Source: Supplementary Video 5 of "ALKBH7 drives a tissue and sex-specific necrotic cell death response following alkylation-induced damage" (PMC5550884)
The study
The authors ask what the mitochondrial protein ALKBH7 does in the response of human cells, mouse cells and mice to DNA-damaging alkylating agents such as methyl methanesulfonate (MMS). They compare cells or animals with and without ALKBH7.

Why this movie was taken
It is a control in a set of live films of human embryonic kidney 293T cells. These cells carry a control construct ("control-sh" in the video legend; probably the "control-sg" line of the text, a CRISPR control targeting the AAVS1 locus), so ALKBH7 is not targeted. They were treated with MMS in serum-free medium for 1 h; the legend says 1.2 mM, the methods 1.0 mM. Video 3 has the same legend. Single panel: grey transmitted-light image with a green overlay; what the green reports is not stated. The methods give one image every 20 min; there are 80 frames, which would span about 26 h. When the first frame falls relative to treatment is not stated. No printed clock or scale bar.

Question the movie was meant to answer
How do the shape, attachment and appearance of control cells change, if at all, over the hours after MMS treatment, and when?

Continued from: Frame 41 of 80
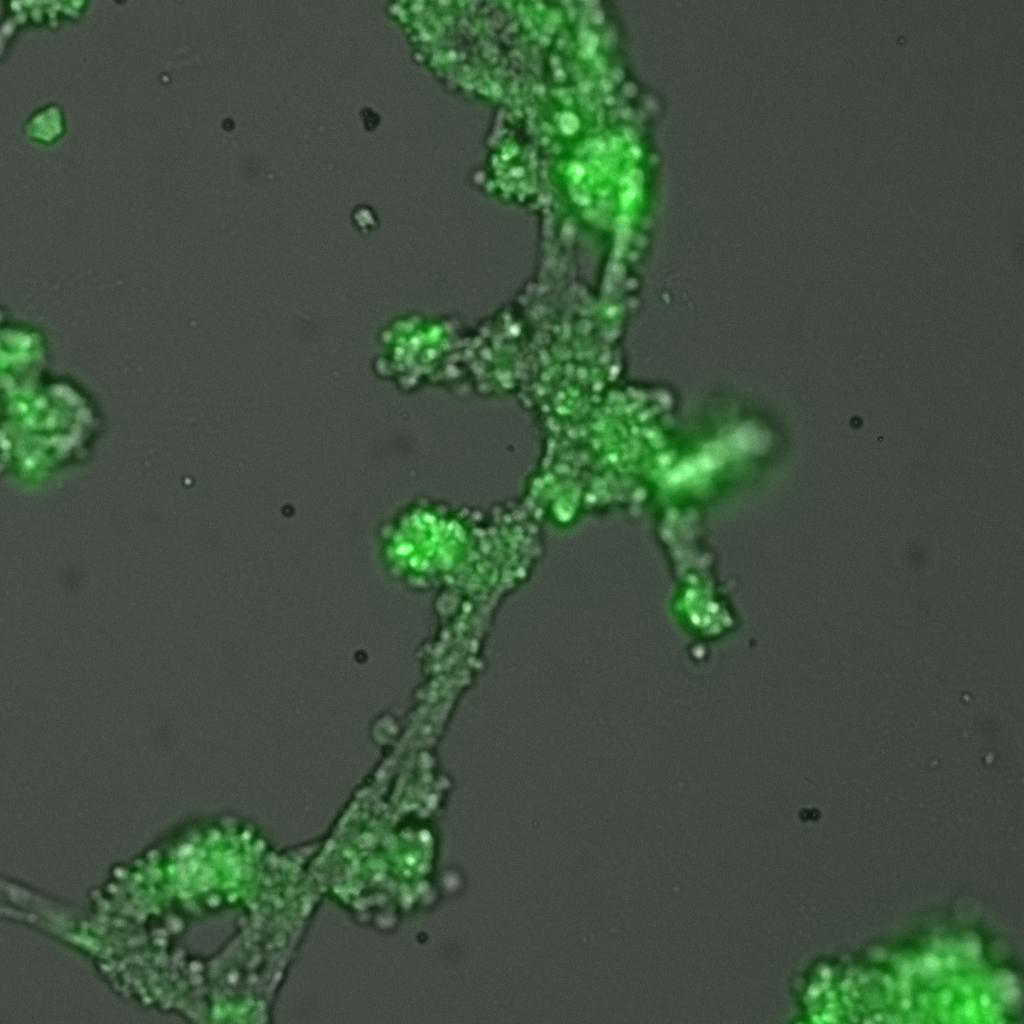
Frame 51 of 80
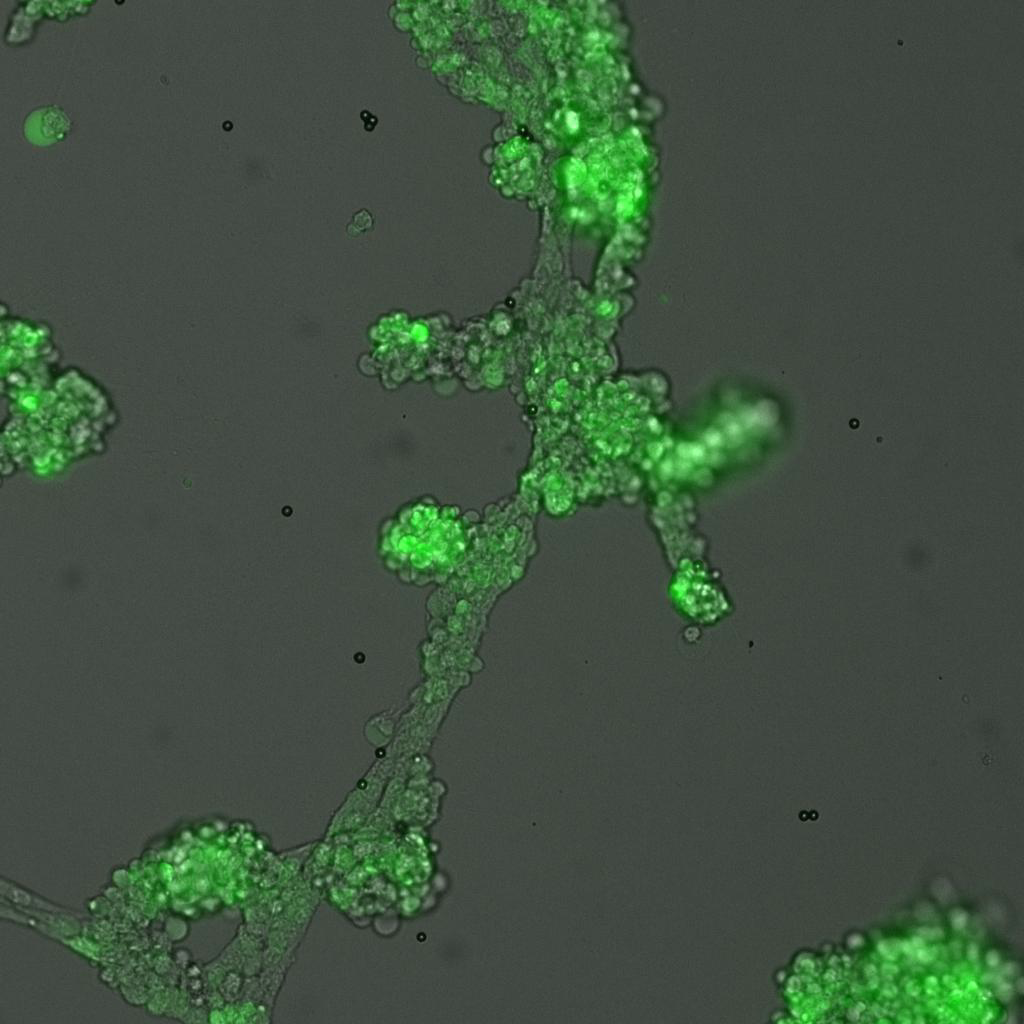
The cells seem to have reached a near-arrested, swollen-bleb state. Over these ten intervals (about 3 h 20 min), most visible change falls within the first 40 min: cord ends and colonies shift slightly, and rounded, smooth blebs stand out across the sheet. Sharper focus at that step exaggerates the change. For the remaining 2 h 40 min or so, the bodies barely move and few blebs retract, so active contraction and cortical repair have probably largely stopped, as expected if ATP has run low.

Swelling now shows in two more places. An isolated, formerly angular cell begins to bulge midway and ends with a smooth, fluorescent balloon beside its granular body, the same form the hanging cord's satellite took before it emptied. A pale bubble on the lower cord has also widened slightly. Water entry after failing ion control would fit; in necrosis, blebs that swell this way typically go on to rupture (PMC3513597). This leans toward necrosis, although late apoptotic cells can swell too. The arrested network stays attached, so being in place no longer implies active adhesion or viability. Retained signal argues against wholesale leakage, but cannot exclude small membrane defects.

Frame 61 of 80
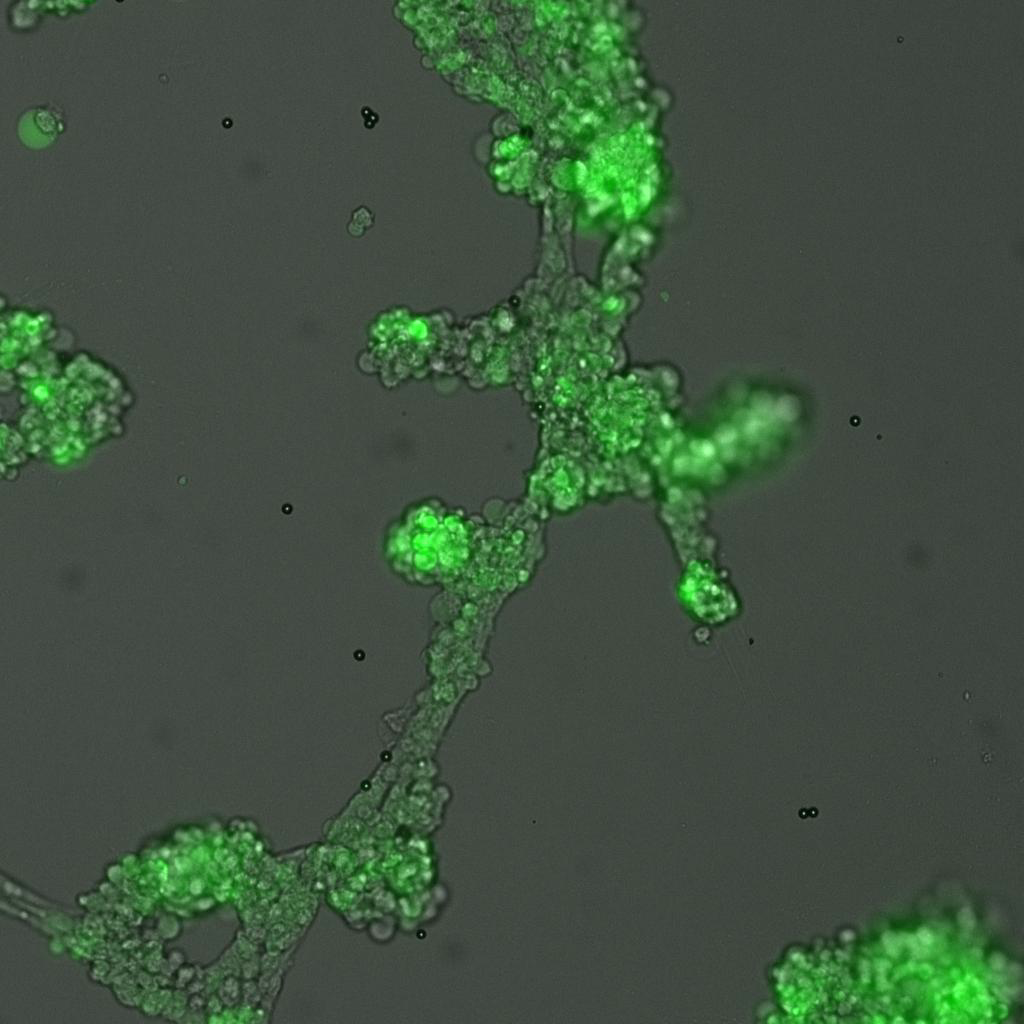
The cells stay in their arrested, blebbed state, but a few blebs show what that state leads to: passive swelling and, in one more place, loss of contents. Over these ten intervals (about 3 h 20 min), the pale bubble on the lower cord keeps its shape and signal for about 100 min, then empties within one 20-min interval. A crumpled granular remnant is left inside a thin outline of nearly the old size. Because the outline stays, the bubble did not simply deflate by draining back into its cell; its membrane probably became leaky and released its soluble contents. Elsewhere, a pale bubble rounds out beside the small clump near the upper mass, and the bright clump by the lower cord comes to carry fewer, larger beads, through swelling or fusion. The isolated cell's balloon is now larger than its shrunken granular body.

Water entry through failing ion control fits this and leans further toward necrosis, but secondary necrosis after apoptosis could look the same. The network shifts only slightly, so I see little active contraction. Most bodies keep their signal, so leakage appears local rather than general.

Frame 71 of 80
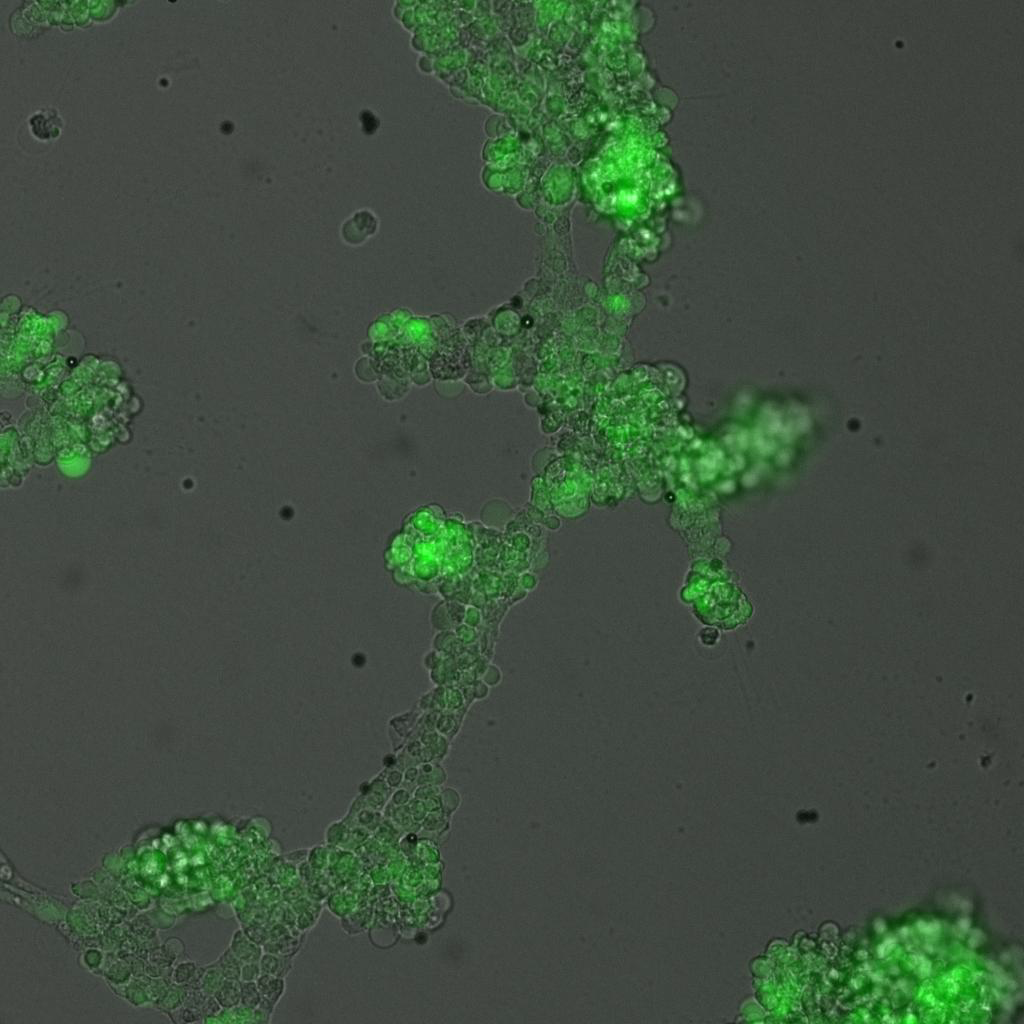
Lysis spreads cell by cell, and the isolated cell shows it best: its fluorescent balloon fades to about half its brightness over the first hour, then loses the rest within one 20-min interval. Its granular body stays, and so does a faint round outline where the balloon was. Dimming followed by complete loss inside a lasting outline suggests that the membrane first leaked slowly and then became freely permeable, rather than collapsing or tearing away, as expected once failing ion control lets water in. On the side colony, one bright cell swells into a sphere and loses its signal between two frames late in the interval, while two bright bodies at the colony's edge give way to one large, smooth sphere. Another small isolated body now carries a wider, pale bubble, so other cells are following the same course.

Elsewhere, the network barely moves and remains attached, its cells probably without active contraction. Most keep their signal, so leakage is still local, hours after blebbing. This strengthens the case for a necrotic ending, but secondary necrosis after apoptosis cannot be excluded without a death-pathway marker.

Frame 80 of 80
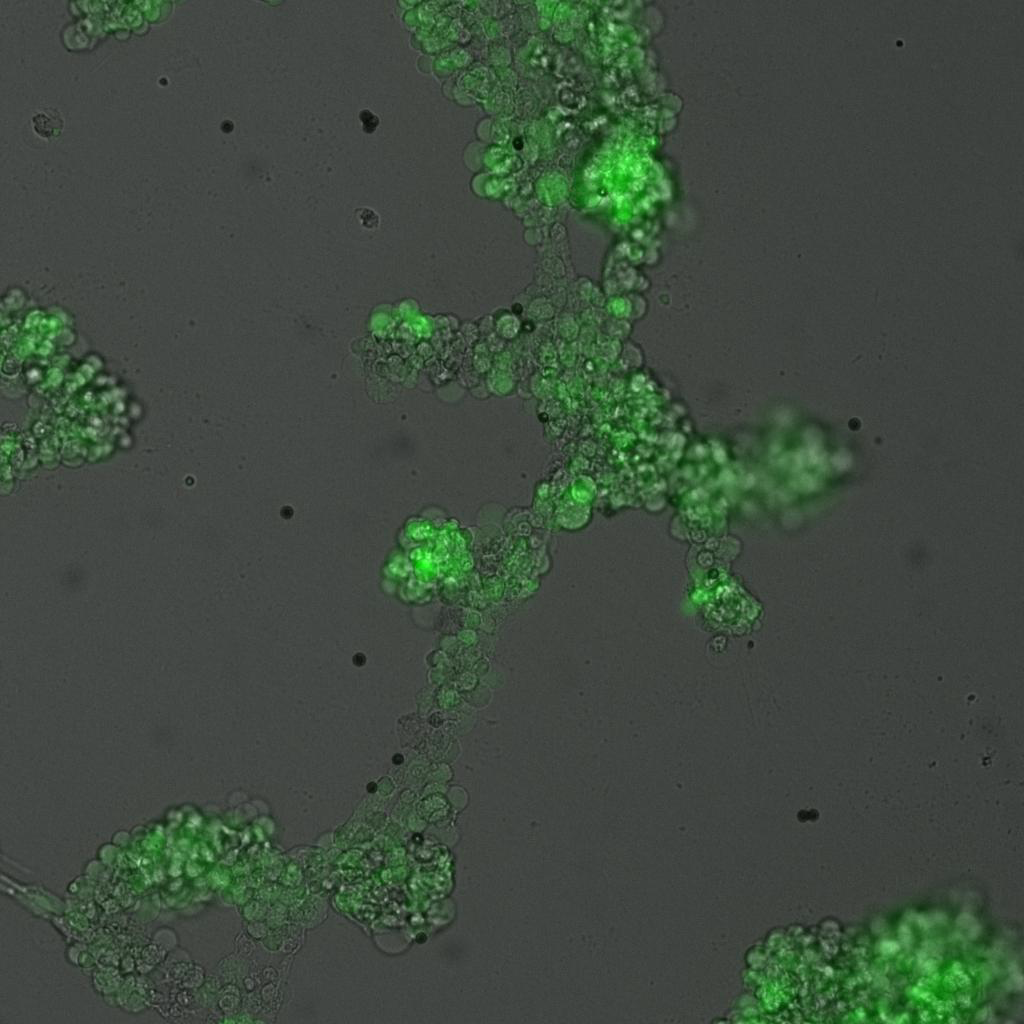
Lysis continues cell by cell. Over these nine intervals (about 3 h), the side colony's large bright sphere loses its signal within the first 40 min. The second isolated body first swells until its bubble surrounds most of it, then empties within the next 20 min or so, leaving a granular remnant in a faint round outline that lasts about an hour. Both probably became permeable rather than tearing away, as the first isolated cell did. The central sheet's signal also drops, by perhaps a quarter between similarly focused frames, and parts of the lower cord and the side arm's tip look pale and ghost-like; membrane leakage would fit, although focus contributes. Rounded bodies along the upper network look larger, and the raised clump sags outward passively.

Across the film, these cells contract within hours, bleb patchily from about 3–5 h and across the central sheet by about 9 h, then nearly arrest by 14 h. Apart from one early rounded cell, emptying begins near 12.5 h and recurs from 18 h on. Most remnants stay attached and many keep some signal. This favours a slow necrotic ending, possibly secondary to apoptosis. In companion films, mock-treated control cells and both MMS-treated ALKBH7-knockdown lines stay spread and fill the dish, so the response here probably requires both MMS and ALKBH7.

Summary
HEK293T cells hold a loose sheet together by balancing actomyosin tension against adhesion to the dish and to each other. At the stated 20-min interval, they first smooth their edges and compact locally (to about 40 min), as mock-treated cells also do. By 3 h, tension probably outpaces adhesion and the cords shorten, some recoiling within one frame. By 5 h, free ends round up and roughen. Blebbing then spreads patchily, crossing the central sheet between about 8 and 9.5 h; by 10 h the cells cover nearly 40% less area. The last smooth lobe breaks into beads by about 12 h, and movement nearly stops by about 14 h. The blebs then persist for hours, probably because cortical repair and ATP supply have failed. Some bodies swell into balloons from about 9 h. The first balloon empties near 12.5 h, a pale bubble near 18.5 h, and others between 21 and 24.5 h, often leaving a faint outline. By 26 h most remnants remain attached and many keep some signal. This favours slow necrosis, possibly secondary to apoptosis.

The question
The movie answers the descriptive question clearly: control cells change profoundly. Attached, spread cells (frame 1) contract and blunt by frame 10, and round up and bleb at free ends by frame 16. They bleb across the sheet by about frame 29, and carry balloons in a nearly still network by frame 51. Frame 80 shows swollen, partly pale remnants. Adhesion weakens early, yet wholesale detachment never follows.

The companion films help with cause. Mock-treated control cells spread and grow over the same span, and so do both ALKBH7-knockdown lines after MMS, while the other two control films with MMS contract and bleb like this one. MMS therefore drives the change and ALKBH7 is probably needed for it, although each line and condition is seen in few fields. Timing after MMS is only partly answered, because the start relative to treatment is unknown. The death pathway stays open without a viability dye.

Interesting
1. The central sheet blebs part by part within about 80 to 100 min, between roughly 8 and 9.5 h, after holding out for hours. Its upper part goes before its broad lobe. Cells may share a threshold or pass stress through contacts. The order is fairly clear, though a focus change sharpens the last step, and coupling is a guess. Gap-junction blockers, sparse plating and faster imaging could test it.

2. Several bodies, including two isolated cells and the cord's satellite, separate a smooth, fluorescent balloon from a granular part, then lose the signal while a faint outline remains. Soluble cytosol may flow into a bleb lacking cortical support while organelles stay behind, until the membrane becomes permeable without tearing away. The sequence is clear, the mechanism moderately likely. Actin and organelle markers, a membrane-impermeant DNA dye and osmotic protectants would test it.

3. Blebs persist for many hours before most visible lysis, and remnants stay attached. Energy failure may arrest the cortex well before the membrane gives way. In mouse fibroblasts, MMS lowers NAD and then ATP within about 2 h of washout (PMC7010680), long before lysis here, but energy was not measured in these cells. The delay is clear, though small leaks could be missed. ATP or NAD sensors with a death dye, plus PARP or caspase inhibitors, in control and ALKBH7-depleted cells, could order these events.

